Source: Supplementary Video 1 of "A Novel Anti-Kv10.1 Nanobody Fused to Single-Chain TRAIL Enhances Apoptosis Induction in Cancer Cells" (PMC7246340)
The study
The authors fuse antibody fragments against the potassium channel Kv10.1 (a nanobody, VHH-D9, or a single-chain antibody, scFv62) to single-chain TRAIL, a ligand that can trigger cell death, and test the fusions on cultured human tumour cells.

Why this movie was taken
It belongs to a set comparing spheroids of the human pancreatic cancer line Capan-1 with and without the fusions. Its legend names no fusion protein, so it is taken to be the control; whether it received the sensitiser cycloheximide, used with the fusions, is not stated. One spheroid of Capan-1 cells alone, in a round-bottom low-attachment well with 2% Matrigel, was imaged in an IncuCyte for 24 h from the onset of treatment. Grey is the transmitted-light image; green is a caspase-3/7 reagent that stains nuclear DNA once cleaved, reporting apoptosis. Single panel after a title card; 1 image per hour, shown at 5 frames per second. Clock at lower right; scale bar 300 µm; field 1.70 × 1.27 mm.

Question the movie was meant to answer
Does caspase activity or spheroid shape change over 24 h without a fusion protein, and if so when and where?

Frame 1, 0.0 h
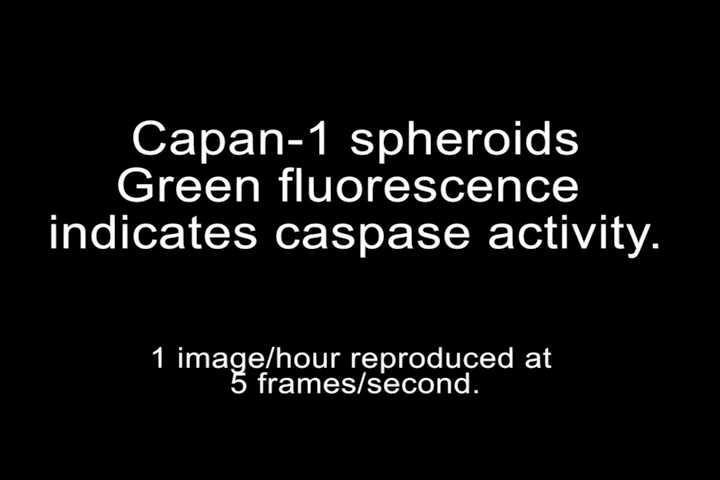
Capan-1 cells are human pancreatic ductal adenocarcinoma cells. In a low-attachment well with a little Matrigel, they cannot spread on plastic, so they hold on to one another and to the matrix proteins and build a compact, epithelial-like ball. In spheroids generally, outer cells get the most oxygen and nutrients and do most of the dividing, while deeper cells can become starved and die if the ball is large enough.

The reporter reads the executioner step of apoptosis: active caspase-3 or -7 cleaves the reagent, freeing a dye that binds nuclear DNA. TRAIL can drive that step by clustering death receptors DR4 and DR5, which activates caspase-8; the fusions are meant to concentrate TRAIL on cells displaying Kv10.1. Here no fusion is named, so the spheroid should reveal its own background death and any spontaneous compaction, growth or shedding. Cycloheximide, if present, could raise that background by depleting short-lived survival proteins such as c-FLIP.

The spheroid's state cannot be judged yet: this frame is only a title card, stating that fluorescence indicates caspase activity and that images are hourly. Its starting shape and caspase level must come from the first real image, and onset can be timed only to about an hour.

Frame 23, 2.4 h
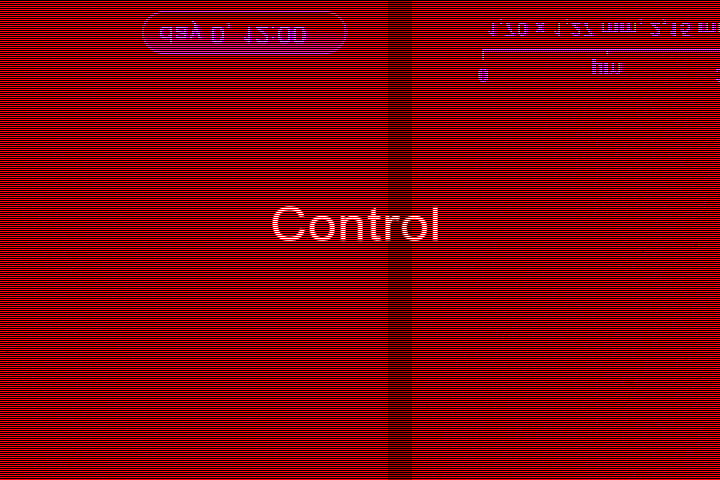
The spheroid still cannot be seen, so nothing can be said yet about its shape or caspase activity. The striped field is a damaged transition between the title card and the images, not reporter signal. The word "Control" now supports the assumption that these Capan-1 cells received no fusion protein. It does not say whether cycloheximide was added, so any apoptosis seen later could be ordinary turnover in the spheroid or, if the drug is present, loss of short-lived survival proteins.

An inverted, ghosted clock appears to read day 0, 12:00, but it could be elapsed time or a time of day. The first clear image must settle this, and the 2.4 h label should not be read as 2.4 h of treatment. That image will give the baseline for judging later compaction, shedding or caspase activation.

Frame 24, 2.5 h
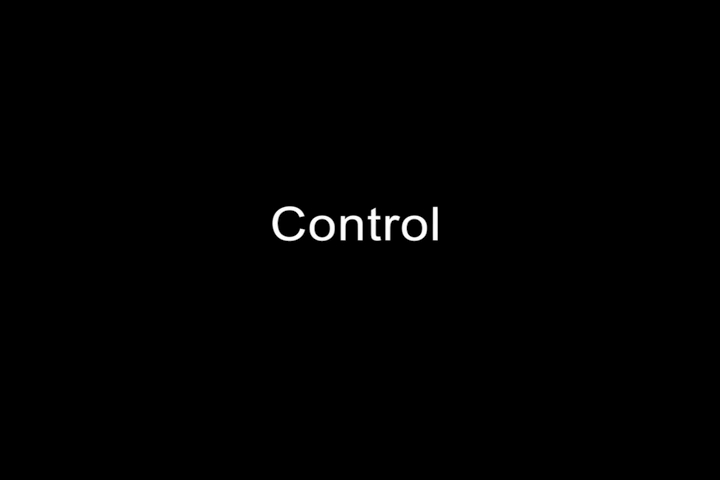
The Capan-1 spheroid is still out of view, so this interval says nothing about its survival, shape or caspase-3/7 activity. The frame is a clean title card reading "Control", which confirms that the sequence to come is the untargeted comparison; the striping just before it was a video fault, and the dark field here is not a caspase-negative spheroid.

The label also leaves the drug question open, because a control could mean medium alone or cycloheximide without fusion. The two predict different things. With medium alone, apoptosis would probably stay at the scattered turnover level expected of a dense tumour-cell ball, whereas cycloheximide, by blocking synthesis of short-lived inhibitors such as c-FLIP, might let caspase activity creep up over several hours even without added TRAIL. The first real image must supply the baseline for telling pre-existing dead cells from new activation.

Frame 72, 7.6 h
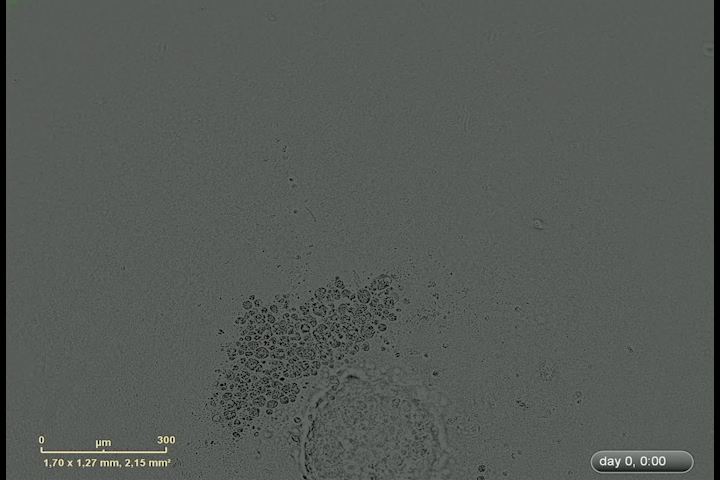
At treatment onset, the Capan-1 cells are divided between a compact spheroid and a loose crowd beside it, with no clear caspase-3/7 signal in either. The clock reads day 0, 0:00, so this is the baseline, and the earlier ghosted 12:00 cannot mark the start.

The spheroid has a smooth, rim-like border and indistinct cell outlines, as expected when epithelial cells adhere tightly. It is roughly 350 µm across, though part lies outside the field, so its core may be near the limit of oxygen supply; that cannot be seen here.

The neighbouring cells are rounded, granular and individually distinct, with fine debris around them. They were probably never incorporated or were shed before imaging, so the treatment period did not cause their separation. Their lack of signal does not prove health: cells that died earlier may no longer have active caspase, and the reagent may have had little time to be cleaved.

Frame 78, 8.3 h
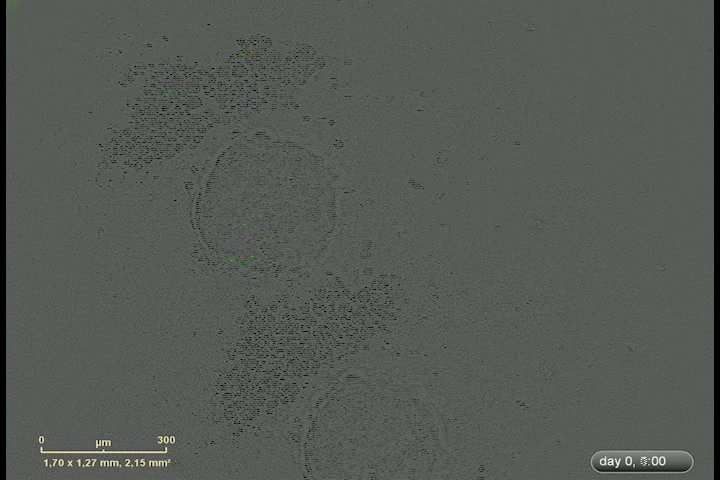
The first caspase-3/7 signal now appears, as sparse, faint points in the loose crowd and in the side of the spheroid facing away from it. This is a blend of two hourly images, so the apparent second spheroid is the same one at baseline. The clock digit is mixed, though the next image should be 1 h.

Spheroid, crowd and debris keep their arrangement, so the whole field was probably shifted or repositioned; the cells did not migrate. The spheroid, now entirely in view, is still about 350 µm wide with an intact border, showing no clear compaction or swelling.

The crowd's points are new relative to baseline, but the spheroid's marked region lay largely outside that first view, so its onset is unknown. So early and sparse a signal probably reflects cells already committed to apoptosis, revealed as they cleave the reagent; a few cells newly activating caspase remain possible. No fusion is needed for this background death.

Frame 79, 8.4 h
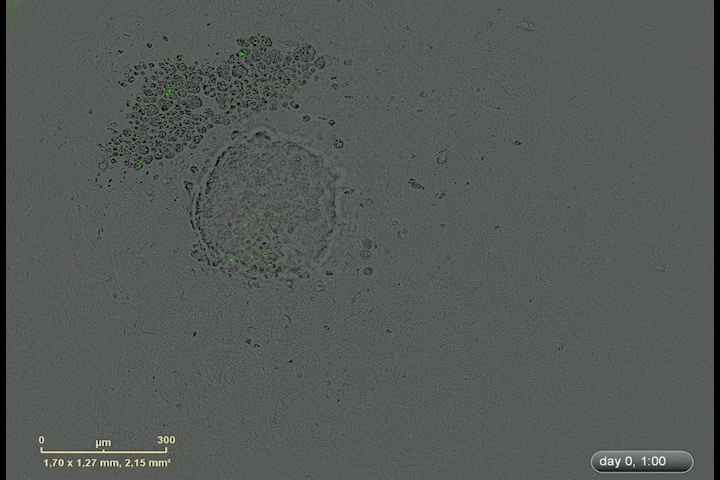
At 1 h of treatment, apoptosis is confined to a minority of cells, and the Capan-1 spheroid remains intact. This is the first unblended image of the time point already partly seen, so the clearer signal is not a further rise in caspase activity.

Within the spheroid, about ten caspase-3/7-positive points cluster in the part facing away from the loose crowd. Several coincide with rounded, individually distinct cells at its ragged edge, whereas the tightly joined cells elsewhere are almost all negative. This fits death of poorly integrated surface cells, perhaps through anoikis, the apoptosis that follows lost adhesion, better than a starved core. The points nearer the centre could lie at any depth in this projection.

In the crowd, scattered cells are positive but most are not; those may be alive, or dead with no active caspase left. The spheroid is still about 350 µm wide, so this background death has not measurably altered its shape.

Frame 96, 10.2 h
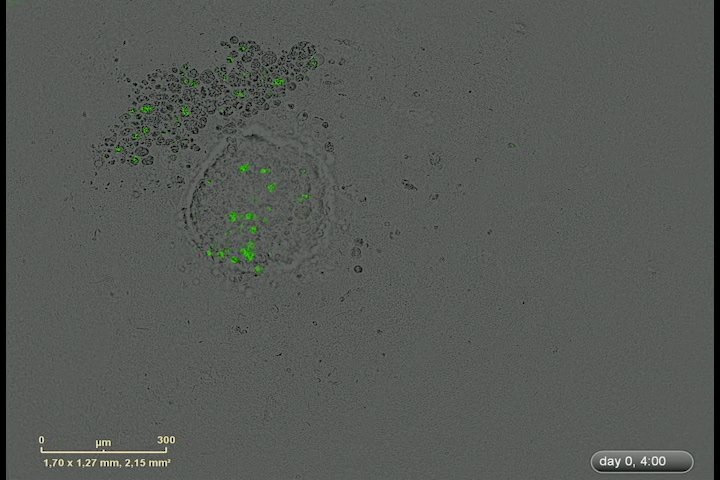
Between 1 and 4 h, more Capan-1 cells reach executioner-caspase activation, in both the spheroid and the loose crowd, still without a fusion protein. By 2 h the spheroid's first caspase-3/7 points, in the part facing away from the crowd, have strengthened. By 3 h new ones appear across the half nearer the crowd, and at 4 h many are larger and brighter. Most keep their places, as expected if individual dying cells accumulate DNA-bound dye, so brightness partly records past cleavage. Slow reagent entry into the dense ball, or a focus shift, could also contribute.

Loosely attached edge cells therefore no longer account for all the death, as I suggested at 1 h, although depth remains unresolved. The scattered pattern fits asynchronous turnover or, if cycloheximide is present, gradual loss of survival proteins. Most of the spheroid remains negative, and its roughly 350 µm width is unchanged, so this apoptosis has not yet disrupted its overall cohesion.

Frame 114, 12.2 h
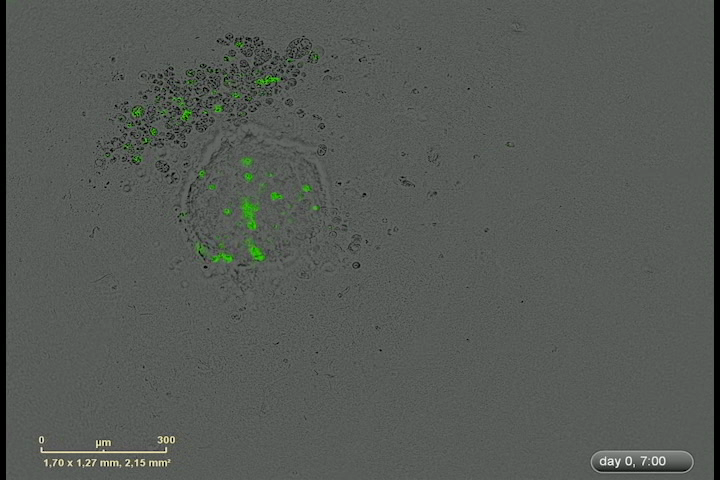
Between 4 and 7 h, more Capan-1 cells show executioner-caspase activity, but apoptosis still involves a minority and the spheroid stays whole; caspase-3/7 signal covers about a tenth of its projected area by 7 h. New positive points appear near its flanks, while scattered signals in the middle give way by 6 h to a bright patch that enlarges by 7 h. Signals also coalesce into patches along the margin facing away from the loose crowd.

Several positive sites shift relative to one another, so I would no longer read them all as fixed cells simply brightening. Living neighbours may be contracting and pushing dying cells together or toward the surface, as epithelia do during extrusion, but turnover of positive cells, fragmenting nuclei or a focus change could look similar. The margin there looks less ragged, perhaps from slight local compaction, yet the overall width remains about 350 µm. On one flank away from the crowd, a few small rounded cells now sit at the border, perhaps beginning to leave it.

The central patch does not establish a starved core, because its depth is unresolved. In the crowd, positive cells remain scattered but gain much as the spheroid does, their signal nearly doubling.

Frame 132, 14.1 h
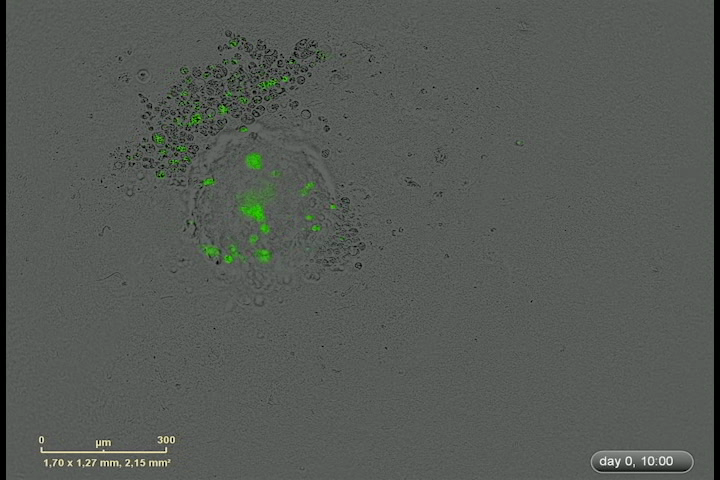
Between 7 and 10 h, apoptotic signal in the Capan-1 spheroid gathers into a few larger patches more than it spreads to new sites, its area rising by about a third. The caspase-3/7 patch nearest the crowd grows roughly fourfold over several hourly images, and the central one becomes compact by 9 h, then gains a diffuse halo at 10 h. Clustered dying cells or fragmenting nuclei could do this; the halo may also be signal from deeper or out-of-focus cells. Flank and margin points rearrange, and some fade.

Small rounded cells accumulate hour by hour beside the flank away from the crowd, first at the border and then farther out. A single cell beside them stays in focus throughout, so they did not simply come into focus in place; shedding from the spheroid is likely, though cells settling from above remain possible. One caspase-positive cell on that border at 8 h lies among them by 10 h. The rim there draws inward by about 15 µm, so the width slips to roughly 340 µm, yet background death has not broken the spheroid's cohesion.

The crowd's end beside the spheroid now closes on it. Its rounded cells are probably sliding or settling in the curved well, since they show no spreading.

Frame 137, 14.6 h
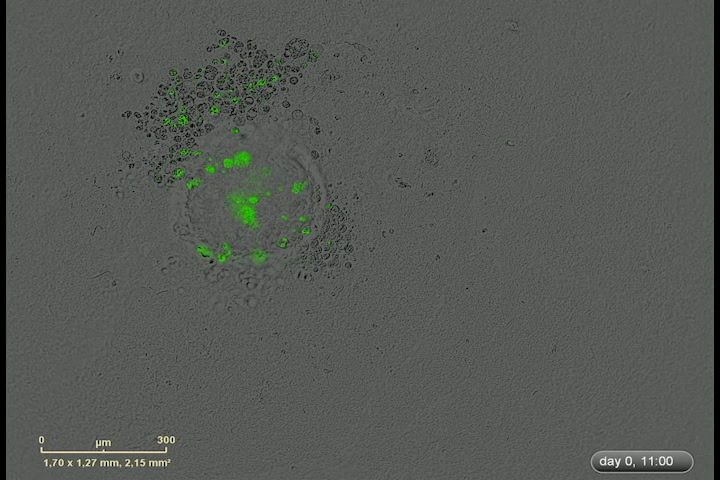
Between 10 and 11 h, Capan-1 cells reach executioner-caspase activation at a few new sites, so apoptosis is again spreading as well as gathering, with signal area up by about a fifth. Two compact caspase-3/7-positive spots appear beside the large patch nearest the crowd, and another near the opposite flank. They could be newly dying neighbours or fragments of the same dying cells separating, which hourly images cannot distinguish. The central patch changes shape as its halo weakens and separate points below it disappear or join it. Shifting dying cells or a focal change could explain this, so it is not clear growth of a dead core.

Small rounded cells beside the flank away from the crowd remain numerous and distinct, as loose cells rather than gathering debris would. Nearly all lack caspase signal, so if the spheroid shed them, detachment need not have followed apoptosis. The crowd's end beside the spheroid jumps inward by about 60 µm, a passive slide more likely than migration. The border nearest the crowd is harder to trace, perhaps from focus or overlying cells, but the spheroid remains cohesive and about 340 µm wide.

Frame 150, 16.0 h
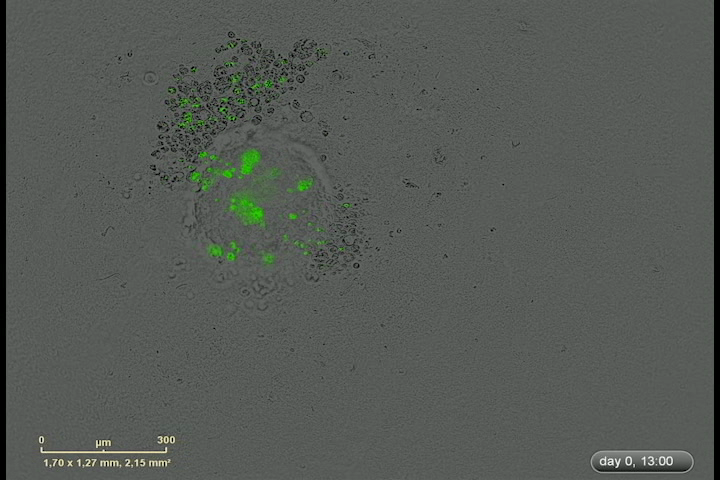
Between 11 and 13 h, background apoptosis in the Capan-1 spheroid both rearranges and grows, its signal area rising by about a sixth. One of the two compact caspase-3/7 spots beside the large patch nearest the crowd joins it, while smaller points multiply at the adjoining flank. Crowd cells overlap there, so those points cannot all be assigned to the spheroid. Small points also multiply just inside the flank bordered by the small loose cells, where new activation or nuclear fragmentation could explain them. The central patch now resolves into several grains, more like a cluster of dying cells or nuclear fragments than a uniform dead core.

On the flank opposite the crowd, a patch nearly vanishes at 12 h and returns at 13 h. DNA-bound dye should not come and go like that, so focus or tilting probably explains it, and some earlier fading I read as possible turnover was likely the same.

In the loose crowd, positive cells look more numerous at 12 h only because that image is sharper; by 13 h the gain is gone. Its end beside the spheroid draws in further, probably by settling or sliding. The spheroid stays cohesive, but the rim beside the small loose cells retreats again, leaving it about 335 µm wide.

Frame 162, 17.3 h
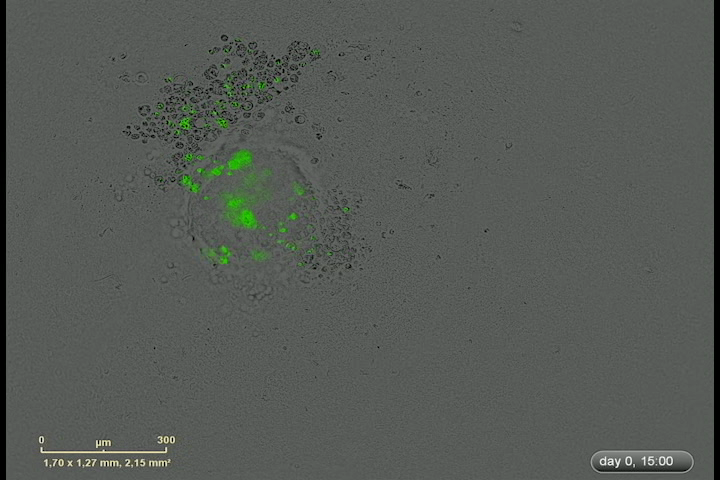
Between 13 and 15 h, the Capan-1 spheroid keeps its cohesion, with no clear rise in apoptosis: caspase-3/7 signal stays at just under a fifth of its projected area. The large patch nearest the crowd changes shape, while the central signal condenses into two lobes, as clustered dying cells or nuclear fragments might when living neighbours shift them. Patches on the flank and margin away from the crowd soften or dim together, again favouring tilt or focus over loss of dying cells. The spheroid is now about 330 µm wide, continuing its slow narrowing.

The loose crowd's end beside the spheroid swings outward by about 40 µm, mostly by 14 h, uncovering part of that flank. Several positive points stay with the spheroid as the overlying cells leave, so these probably belong to it, though others still overlap loose cells. Within the crowd, a few positive cells now sit in two brighter clumps. Outward movement is hard to explain by settling alone, as I had suggested; fluid movement pushing loosely attached, rounded cells is now more likely.

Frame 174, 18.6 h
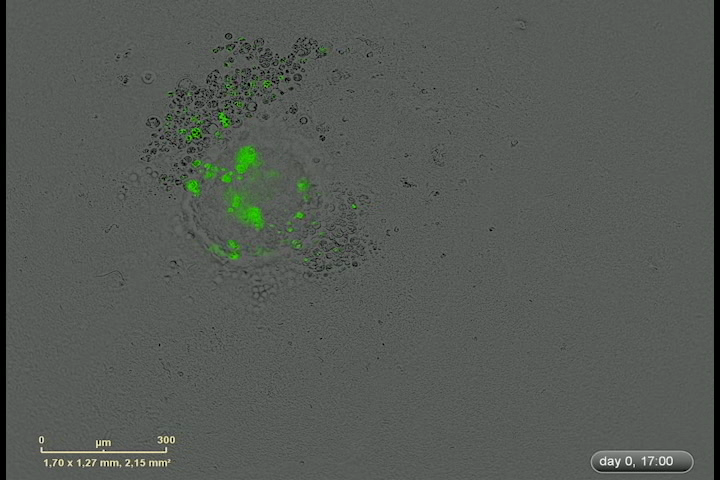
Between 15 and 17 h, the Capan-1 spheroid's background apoptosis again reorganises more than it spreads, and its intact border shows that cohesion holds, while its width slips to about 325 µm. On the flank facing the crowd, two adjoining caspase-3/7 spots become one compact signal by 17 h, and the central lobes narrow. Dying cells packed together by their neighbours, or fragments collapsing into shrinking bodies, could produce both. A flank patch farther from the crowd sharpens from 16 h, while one along the far margin fades by 17 h; new activation is possible at the first, but the opposite changes suit a slight tilt better.

In the crowd, the two positive clumps loosen at 16 h and tighten again at 17 h, so clumping there is reversible. The end beside the spheroid, which had swung outward, draws back in by roughly 25 µm over both hours, while the opposite end stays put. This fits passive drifting of loosely attached cells, though weak adhesion between them could help pull it together.

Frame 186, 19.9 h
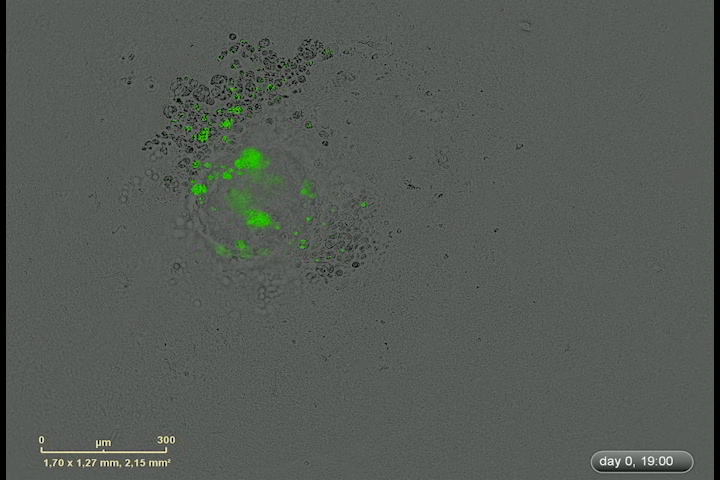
Between 17 and 19 h, executioner-caspase activation continues in isolated cells, while the Capan-1 spheroid itself shows no clear increase. One cell lying apart between the crowd and the spheroid is smooth, round and caspase-3/7-negative at 17 h; at 18 h it has become smaller, dark and lumpy and is positive, and it remains so at 19 h. Shrinkage together with dye release is how an apoptotic cell should look, and it can be followed among its neighbours, so this is one of the cleaner cases of new activation. Loss of adhesion could have primed it for anoikis, but cycloheximide, if present, is also possible.

In the spheroid, one central lobe blurs while the other stays compact, the patch nearest the crowd broadens, and signals along the far margin soften. The border also becomes fainter, favouring a focus or tilt change; the lobe narrowing at 17 h is therefore weak evidence for collapsing dead cells. Cohesion persists, with the width now nearer 315 µm as the rim beside the small loose cells moves inward.

In the crowd, one positive clump separates into smaller groups as cells rearrange, again consistent with weak attachment.

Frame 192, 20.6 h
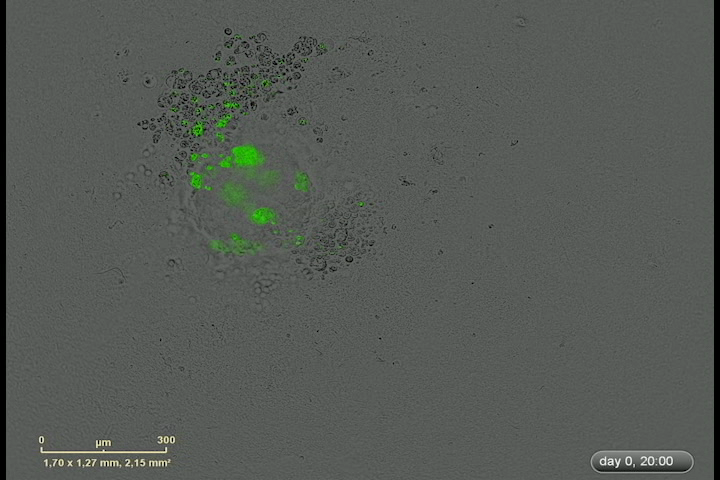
Between 19 and 20 h, the Capan-1 spheroid again rearranges its caspase-3/7-positive material without losing cohesion or clearly recruiting more dying cells. After allowing for a small shift of the whole field, the brighter central lobe becomes rounder and moves roughly 20 µm away from its diffuse partner, which keeps its place. Living neighbours could be pushing separate groups of dying cells apart, but slight rotation of the spheroid would also separate lobes lying at different depths. One flank patch strengthens, and the signals along the far margin join into a band; a partial return of focus is likelier than simultaneous new activation.

The isolated cell that turned positive at 18 h remains so, as expected of lasting DNA-bound dye. The crowd keeps its outline, with only minor regrouping of positive cells.

The spheroid's traceable rim is now about 310 µm across. Followed hour by hour, the rim beside the small loose cells has moved inward by about 45 µm since 7 h, while the opposite rim has moved outward by little more than 10 µm, so the projected outline has really narrowed. Cell loss from that flank, contraction, or rounding up of a flatter ball could each do this.

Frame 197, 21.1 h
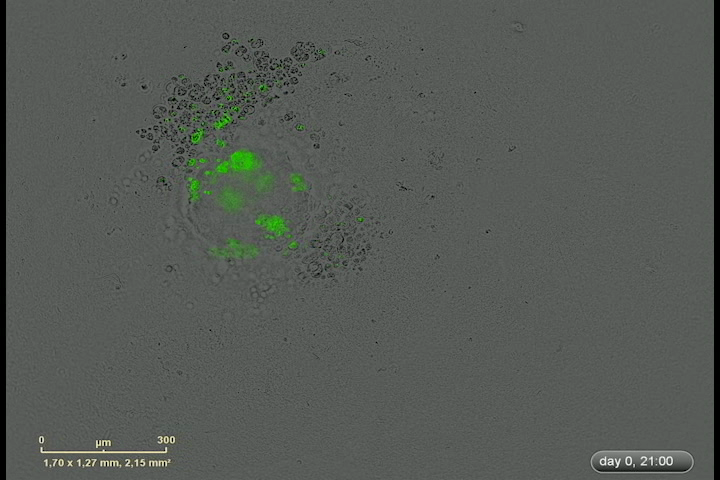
Between 20 and 21 h, the Capan-1 spheroid displaces one group of dying cells within an otherwise stable ball, with no clear new wave of apoptosis. After correcting for a small field shift, the brighter central caspase-3/7 lobe moves roughly 35 µm farther in the same direction as last hour, toward the flank with the small loose cells, changing from compact and round to ragged and grainy. Its diffuse partners, the large patch nearest the crowd and the far-margin band nearly hold position. That favours local movement over the whole-spheroid rotation I considered at 20 h, though depth differences still allow some tilt.

Living neighbours may be pushing the dying group outward, as in extrusion, while nuclei fragment or the group loosens; expulsion is not visible. Flank signals also break into smaller pieces, probably through the same loosening or a focus change.

In the crowd, positive clumps only regroup, and the isolated cell remains positive. The spheroid's rim stays intact at about 310 µm.

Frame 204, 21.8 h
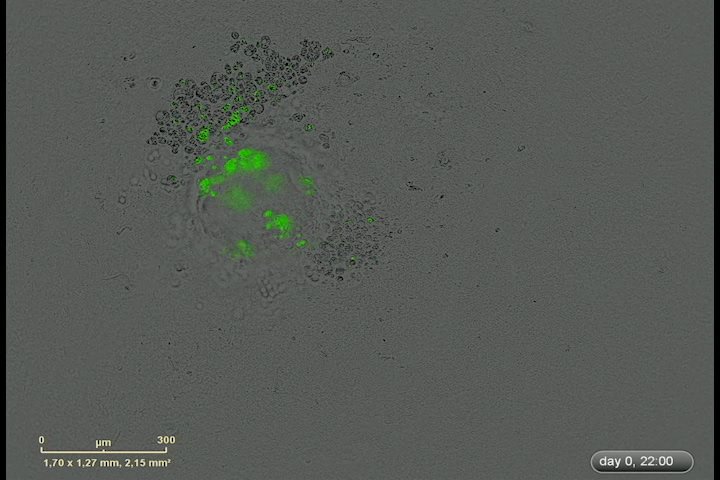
Between 21 and 22 h, the Capan-1 spheroid rearranges its dying cells again, with no clear spread of apoptosis. Allowing for a shift of the whole field of about 20 µm, the central caspase-3/7 group that had been moving toward the flank with the small loose cells almost stops. One spot now stands apart from its main mass, so the group is probably loosening or its nuclei fragmenting. This pause weakens my suggestion of progressive outward extrusion.

Near the crowd, the large patch and its smaller neighbour draw together, while scattered flank points link into a short band. Local packing by living neighbours would fit, as would new activation bridging existing sites. The far-margin band shrinks to a sharper, smaller patch, probably from focus or tilt, since DNA-bound dye should persist.

The isolated cell stays positive, and the crowd only regroups. The spheroid's rim is still traceable at about 310 µm, with no further narrowing in this hour and no break-up.

